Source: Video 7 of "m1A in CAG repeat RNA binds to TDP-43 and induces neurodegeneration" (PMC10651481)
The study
The authors ask whether N1-methyladenosine (m1A) in CAG repeat RNA affects the RNA-binding protein TDP-43, including how the protein behaves in phase-separated droplets, in cells and with purified components.

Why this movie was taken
It is one of four photobleaching (FRAP) movies (Videos 5-8) of droplets formed in vitro, with no cells present. Purified recombinant TDP-43-eGFP (green) was made to form droplets in buffer with 10% dextran as crowding agent, and imaged on a coverslip by confocal microscopy. The set compares no RNA with synthetic (CAG)7 RNA carrying 0, 1 or 3 m1A residues. The four share one caption; from the listed order this is probably the 1 m1A condition, but that is not confirmed. A region inside a droplet is bleached with a 488 nm laser; green brightness reports the amount of fluorescent TDP-43. Single panel; frame interval and scale are not given for the movie.

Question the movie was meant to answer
Does fluorescence in the bleached part of the droplet change after bleaching, and if so how fast and how completely?

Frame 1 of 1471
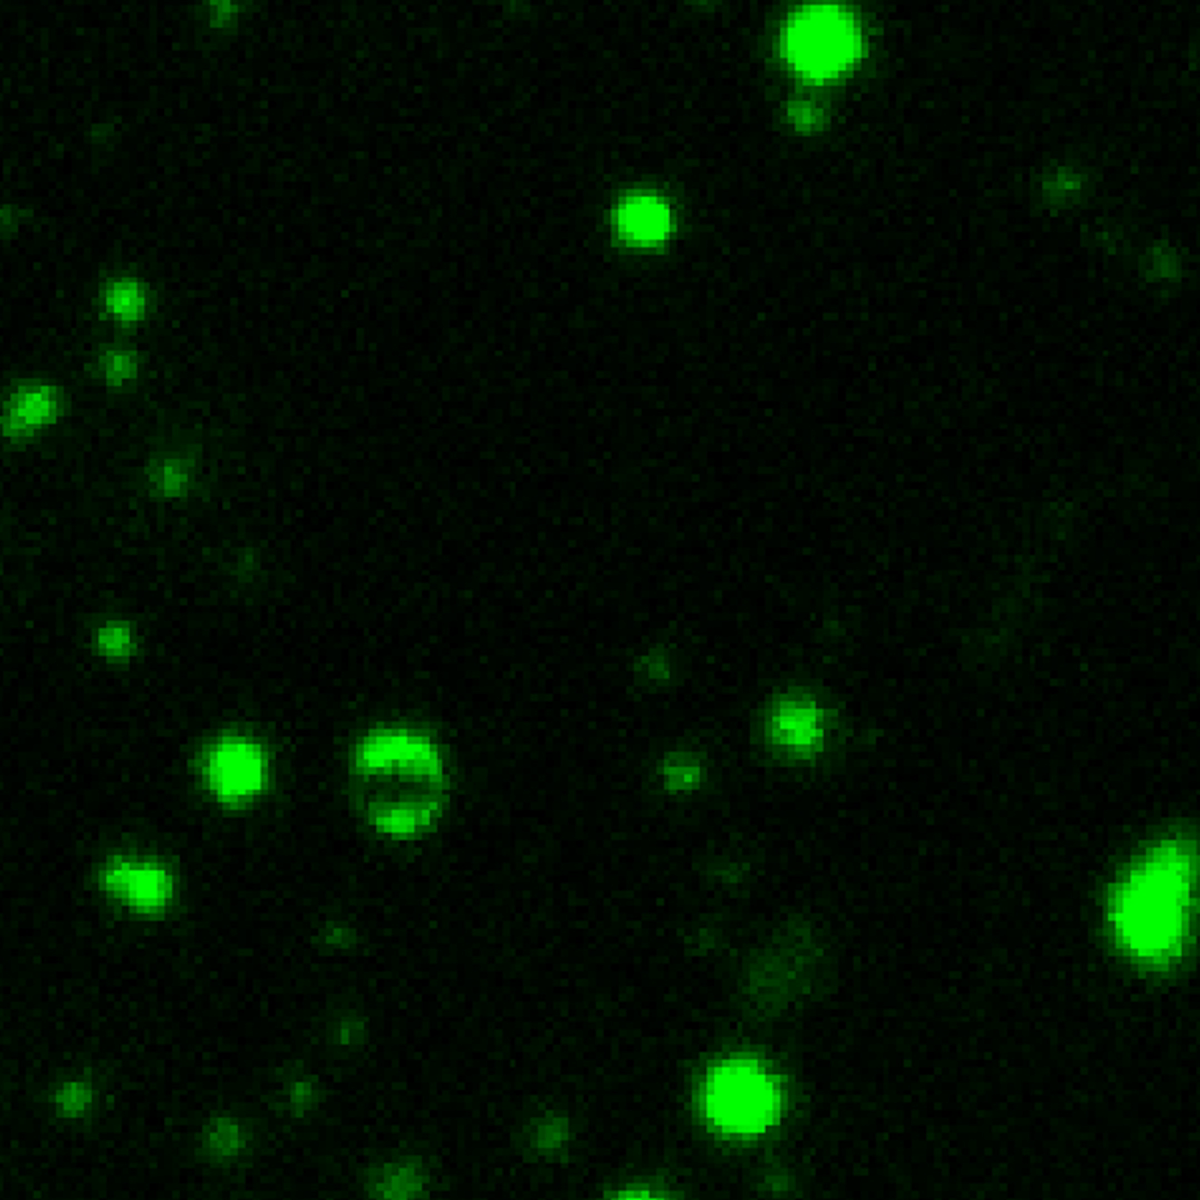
Purified TDP-43-eGFP has separated here into protein-dense droplets within a dilute solution, with dextran crowding favouring the dense phase. TDP-43 is known from other work to condense through weak, multivalent contacts, mainly via its low-complexity C-terminal tail, helped by its self-associating N-terminal domain (PMC8847598), while its two RRM domains bind RNA. CAG repeat RNA, probably with one m1A per strand here, could therefore alter how tightly the proteins hold one another.

The experiment tests how freely the molecules move. Bleaching darkens most eGFP for good but should leave TDP-43 in place, so returning signal mainly reports bleached and fluorescent molecules trading places, within the droplet or with the surrounding solution; some GFP can also relight from a reversible dark state (PMC4169462). In fluid condensates studied elsewhere, internal mixing draws down the unbleached part as the bleached part fills (PMC9758202). A gel-like or solid droplet would keep its dark region.

The target droplet is already bleached: a dark band crosses its middle between two fluorescent caps, the smaller one dimmer, with a faint rim joining them, brighter at one end of the band. The band's survival shows that mixing has not yet erased it, but one frame gives no rate. Neighbouring unbleached droplets serve as references. Many are round, as surface tension would make them, while a few are elongated or paired, possibly through incomplete fusion or sticking. The dark surroundings indicate little TDP-43 in the dilute phase.

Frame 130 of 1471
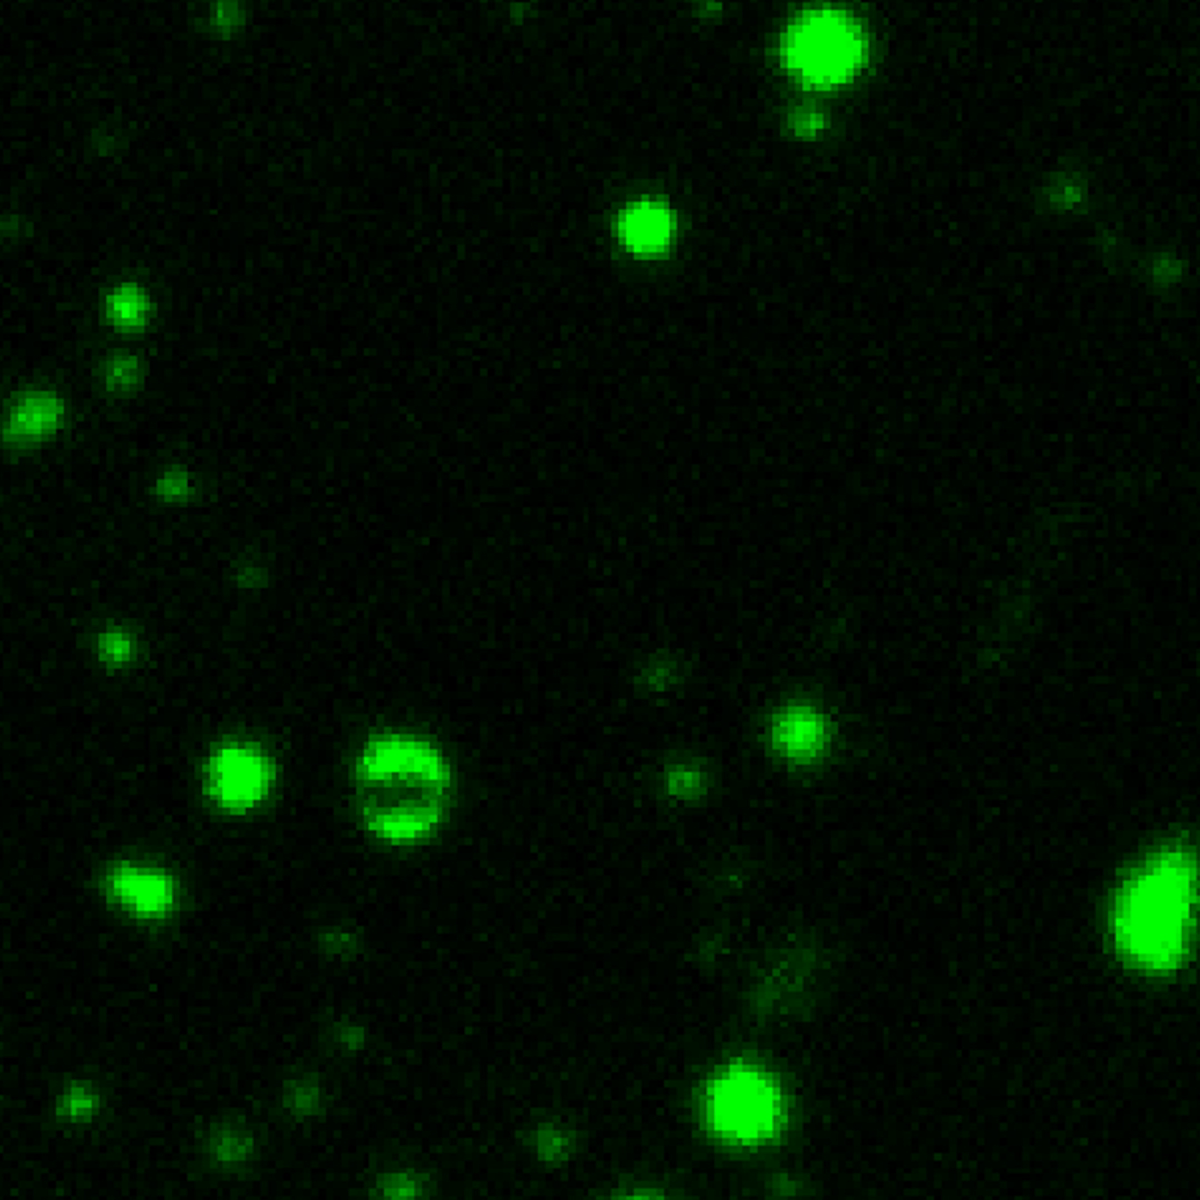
Unbleached TDP-43-eGFP is beginning to replace bleached protein in the target droplet. Over roughly the first tenth of the movie, the bleached band persists between the two caps but is a little narrower, and its core rises from about a fifth to a quarter of the larger cap's displayed brightness. The smaller cap and the rim brighten early, by about frame 65, and then change less. Protein probably creeps in from the band's edges, breaking and remaking contacts as it moves through the dense phase; supply from the dilute phase, from droplet layers above and below, or some eGFP relighting from a dark state could add to the early step.

The whole droplet's signal has risen by about 16% while unbleached droplets changed by no more than a few per cent, so focus or a general gain in brightness is an unlikely cause. The larger cap has not dimmed, although its signal reaches the display ceiling, which could hide a modest draw-down. The limited filling so far cannot separate slow liquid from partly gelled protein, and the file shows each recorded image for about 64 frames, so only three separate time points lie behind this trend.

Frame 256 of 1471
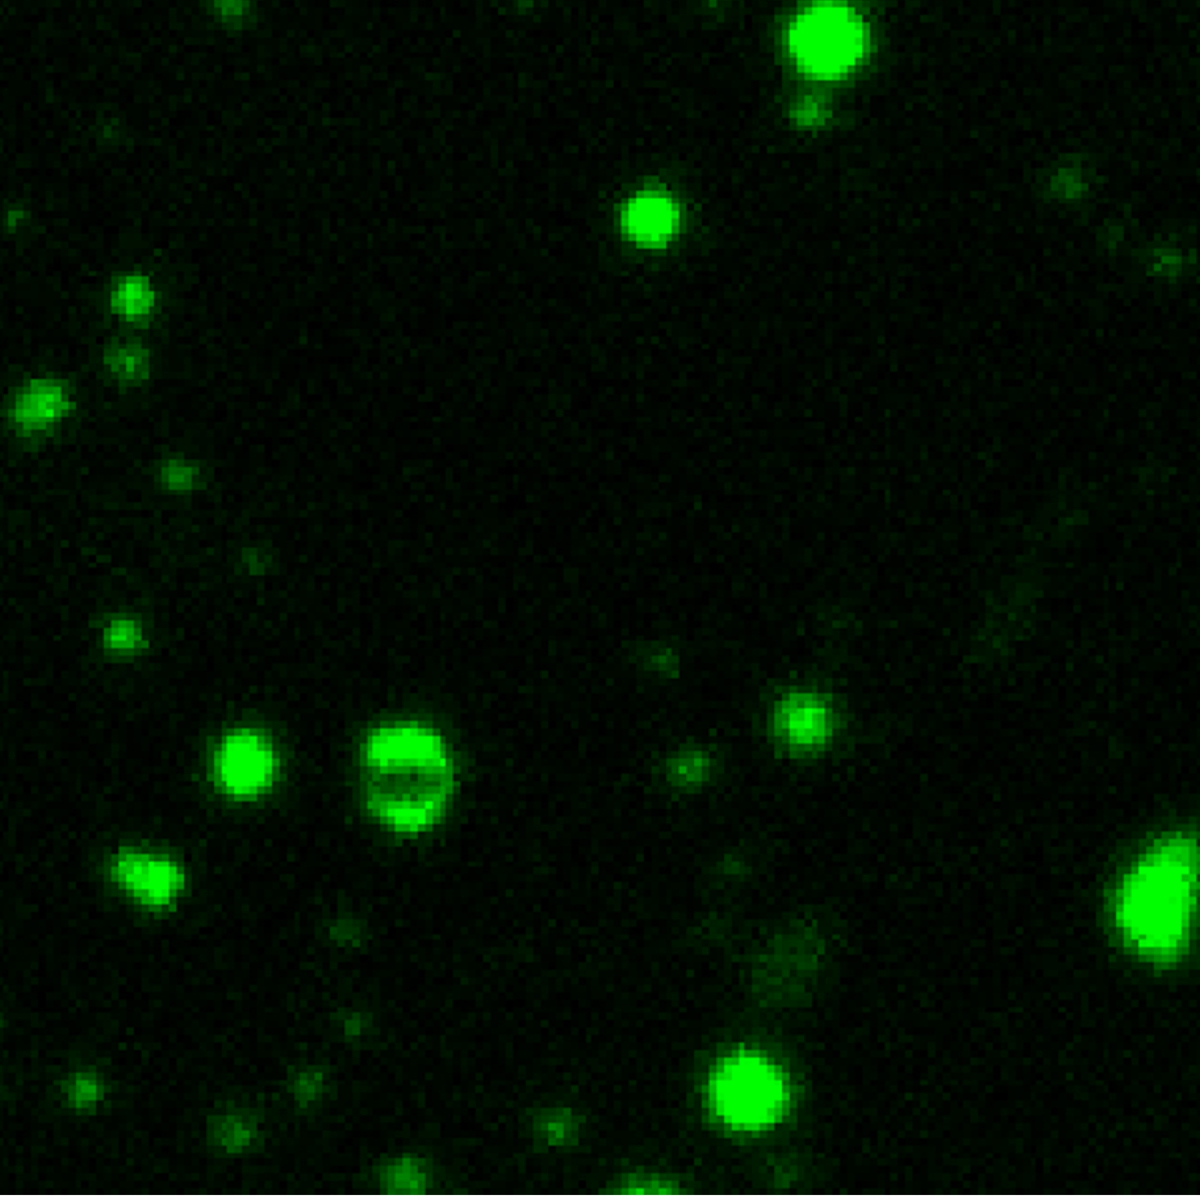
TDP-43 exchange continues inside the target droplet. By about a sixth of the movie, the bleached band still separates two strongly fluorescent caps, but its core has brightened by roughly a third since frame 130, to about 30% of the larger cap's displayed level, and the band has narrowed modestly. Both cap edges have softened and moved inward by a similar small amount, as expected if unbleached protein diffuses in from both sides; slow supply from above, below or the dilute phase could also add signal.

The round reference droplets are unchanged to within about 2%, so the gain belongs to the bleached droplet. Neither cap shows a draw-down.

The neighbouring elongated droplet has not rounded up. A runny liquid would tend to relax under surface tension, so this fits a viscous or partly gelled dense phase, although sticking to the coverslip could also hold its shape. Whether the remaining dark protein is slow or truly immobile is still undecided.

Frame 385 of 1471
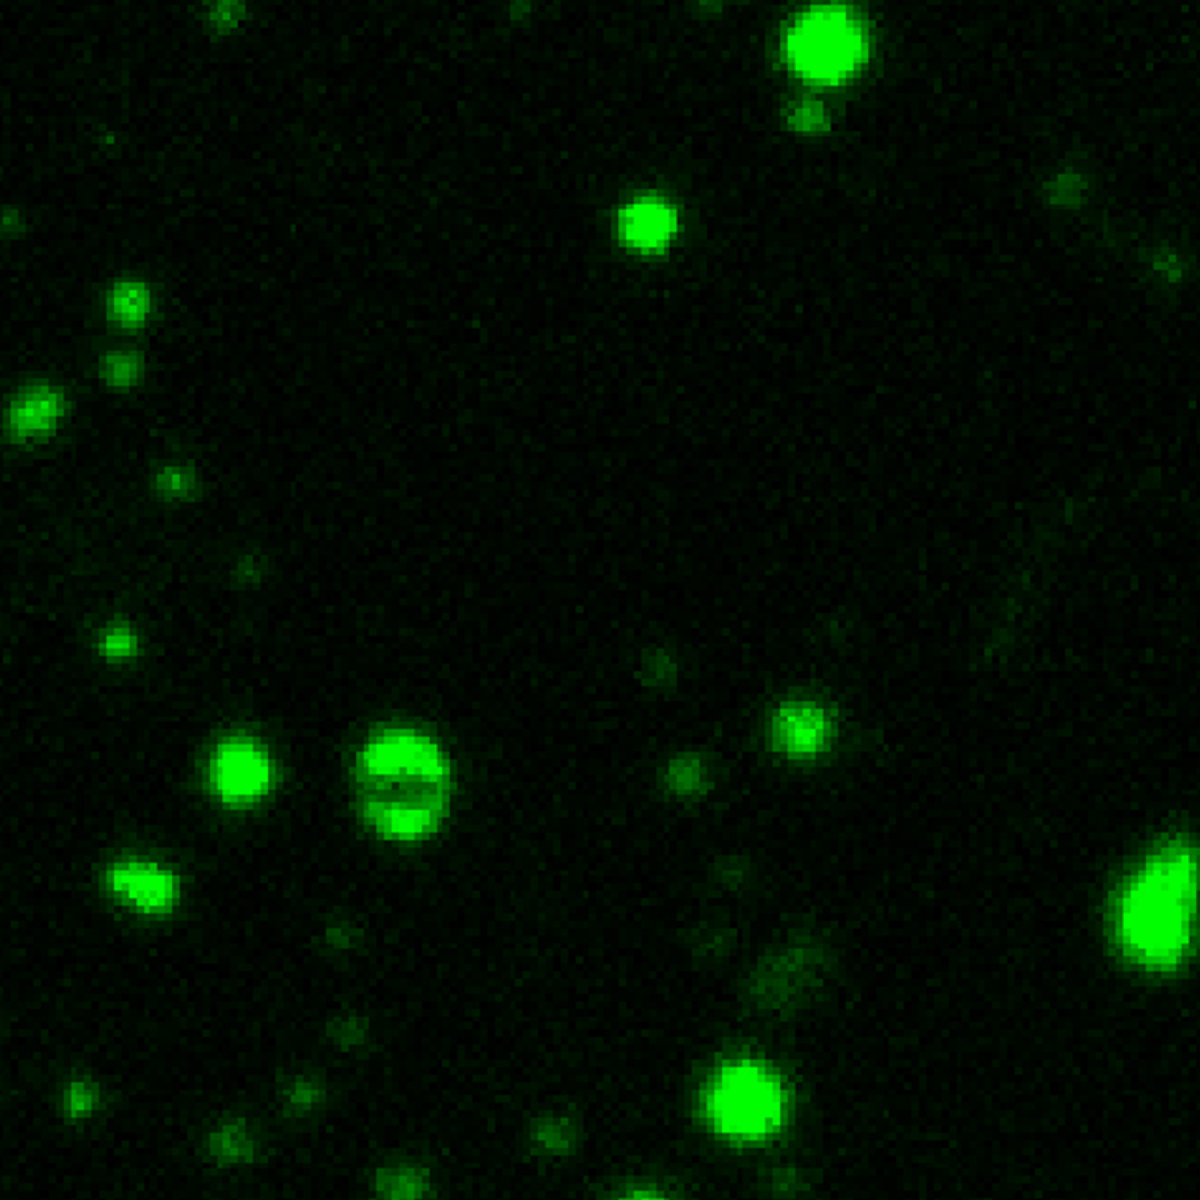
TDP-43 in the target droplet keeps exchanging, and the bleached band is now both slightly narrower and shallower. Its edges have crept inward from both caps by a similar amount, and its core has reached nearly 40% of the larger cap's displayed brightness. The change builds across two successive recorded images, while reference droplets change by only a few per cent, so it is more than flicker. Inward movement from both caps fits lateral diffusion of unbleached TDP-43-eGFP through the dense phase. Neither cap dims in return, so protein may also be arriving from outside the imaged section, although display saturation could hide part of a loss.

The band is still clearly darker than the caps after about a quarter of the movie, so much of the bleached protein has not been replaced. Molecules probably move through repeated breaking and remaking of contacts, perhaps alongside a more tightly bound fraction. The neighbouring elongated droplet remains elongated, with no measurable trend toward a round shape.

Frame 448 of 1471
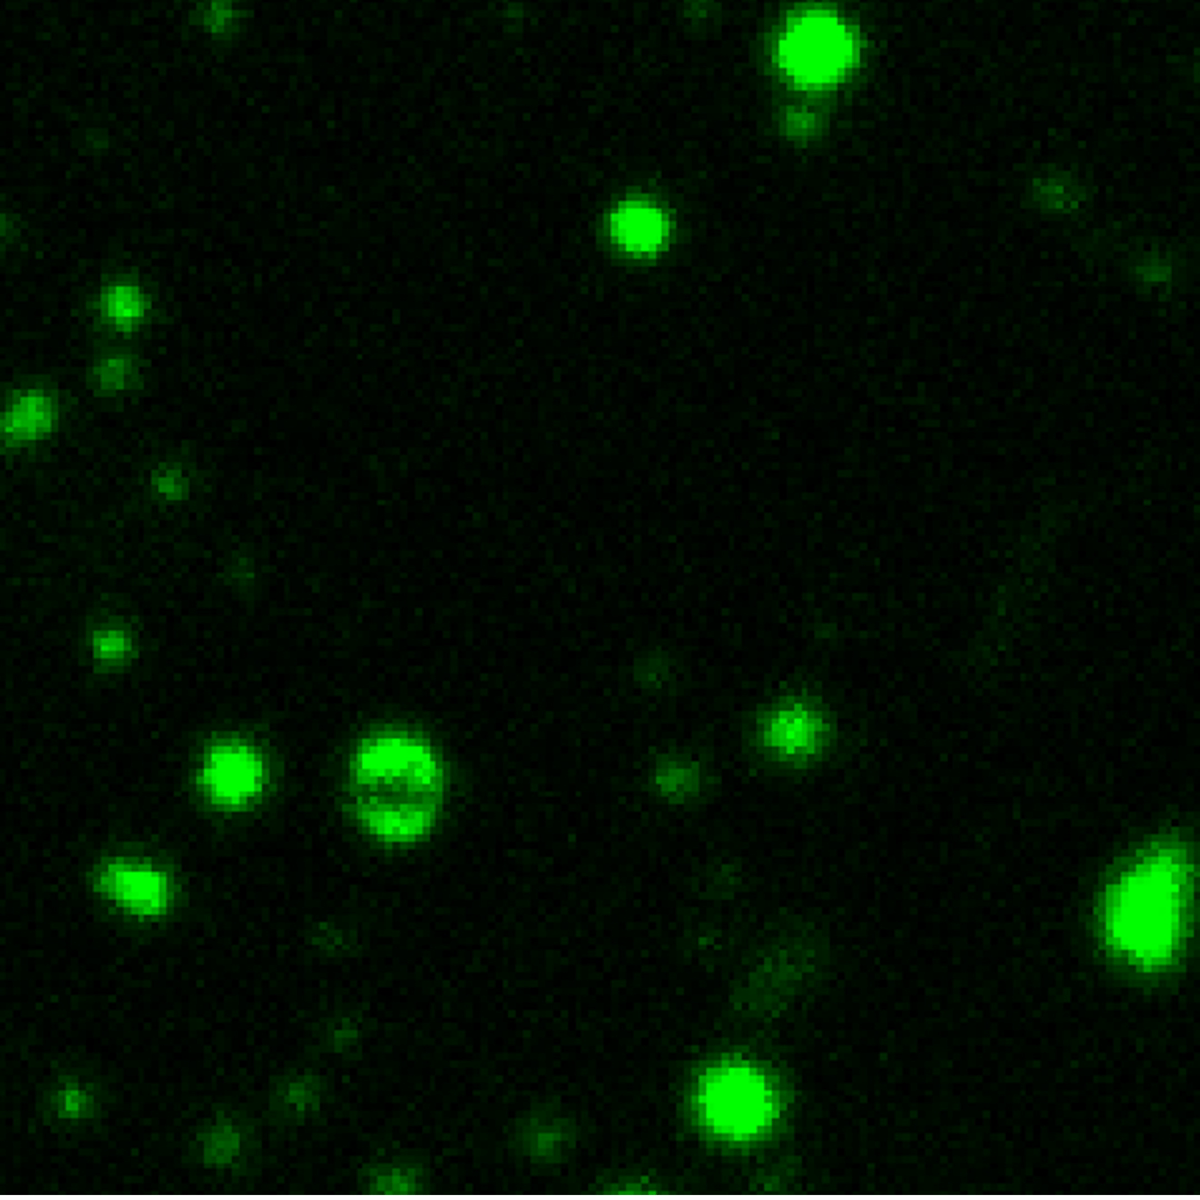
TDP-43 in the target droplet is still only partly mixed. By about 30% of the movie, the dark core persists, but its boundary with the caps has softened and the contrast across the band is lower. Blurring of the edges fits unbleached and bleached TDP-43-eGFP slowly interchanging through the dense phase.

Part of the lost contrast comes from the caps, especially the smaller one, which look dimmer and more uneven. Protein moving into the band would draw down the caps in this way, but several small unbleached droplets have also dimmed, so a slight focus change or slow bleaching by imaging probably contributes. The softer boundary is therefore weaker evidence for exchange than a brightening core would be, and the core has not clearly brightened.

The large tapered droplet keeps its asymmetric shape, and the elongated one near the target has not rounded up. Both fit slow relaxation of a viscous or partly gelled phase, although coverslip adhesion could also hold them.

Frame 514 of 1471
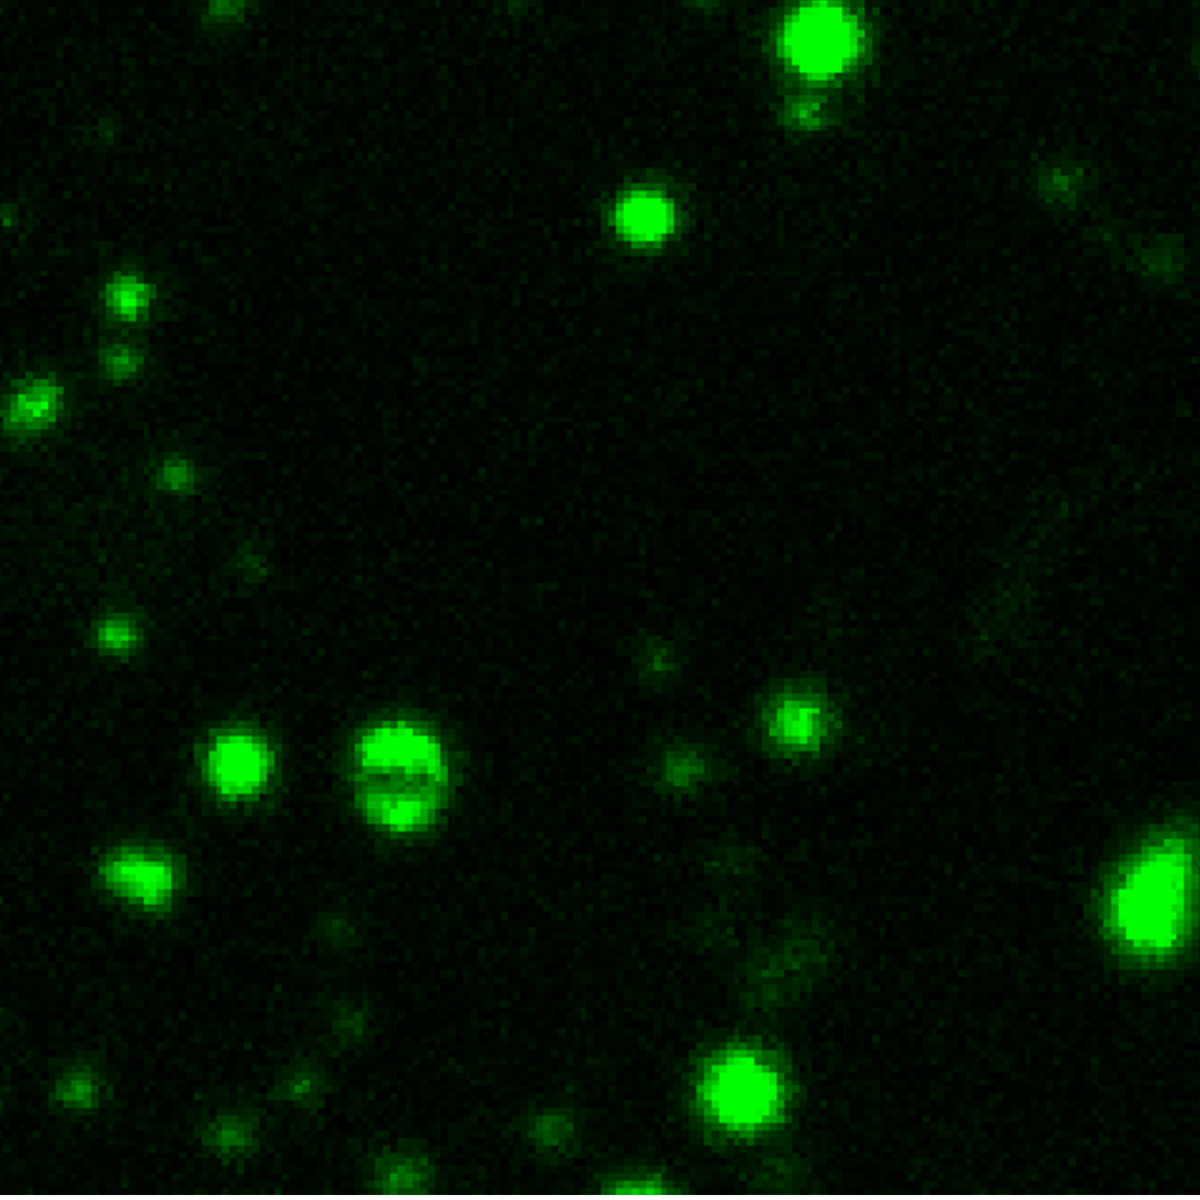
TDP-43 in the target droplet has mixed further over this interval. Just past a third of the movie, the dark band between the caps is visibly narrower than at frame 448 and its core is less dark, at a little over 40% of the larger cap's displayed level, so more of the bleached protein there has been replaced.

Both caps look brighter again, and the neighbouring round droplet, which was never bleached, has brightened by about 4%. Bleached eGFP recovery cannot explain that neighbour, so a small focus shift probably contributes, but the band's core has gained about three times as much. The cap dimming I tentatively linked to draw-down at frame 448 was probably mostly optical.

The smaller cap grades into the band through a zone of intermediate signal. Partial interchange of bleached and unbleached TDP-43 could produce that gradient, though droplet curvature or an uneven bleach could too. The elongated neighbour remains unrounded, still consistent with a viscous or partly gelled phase.

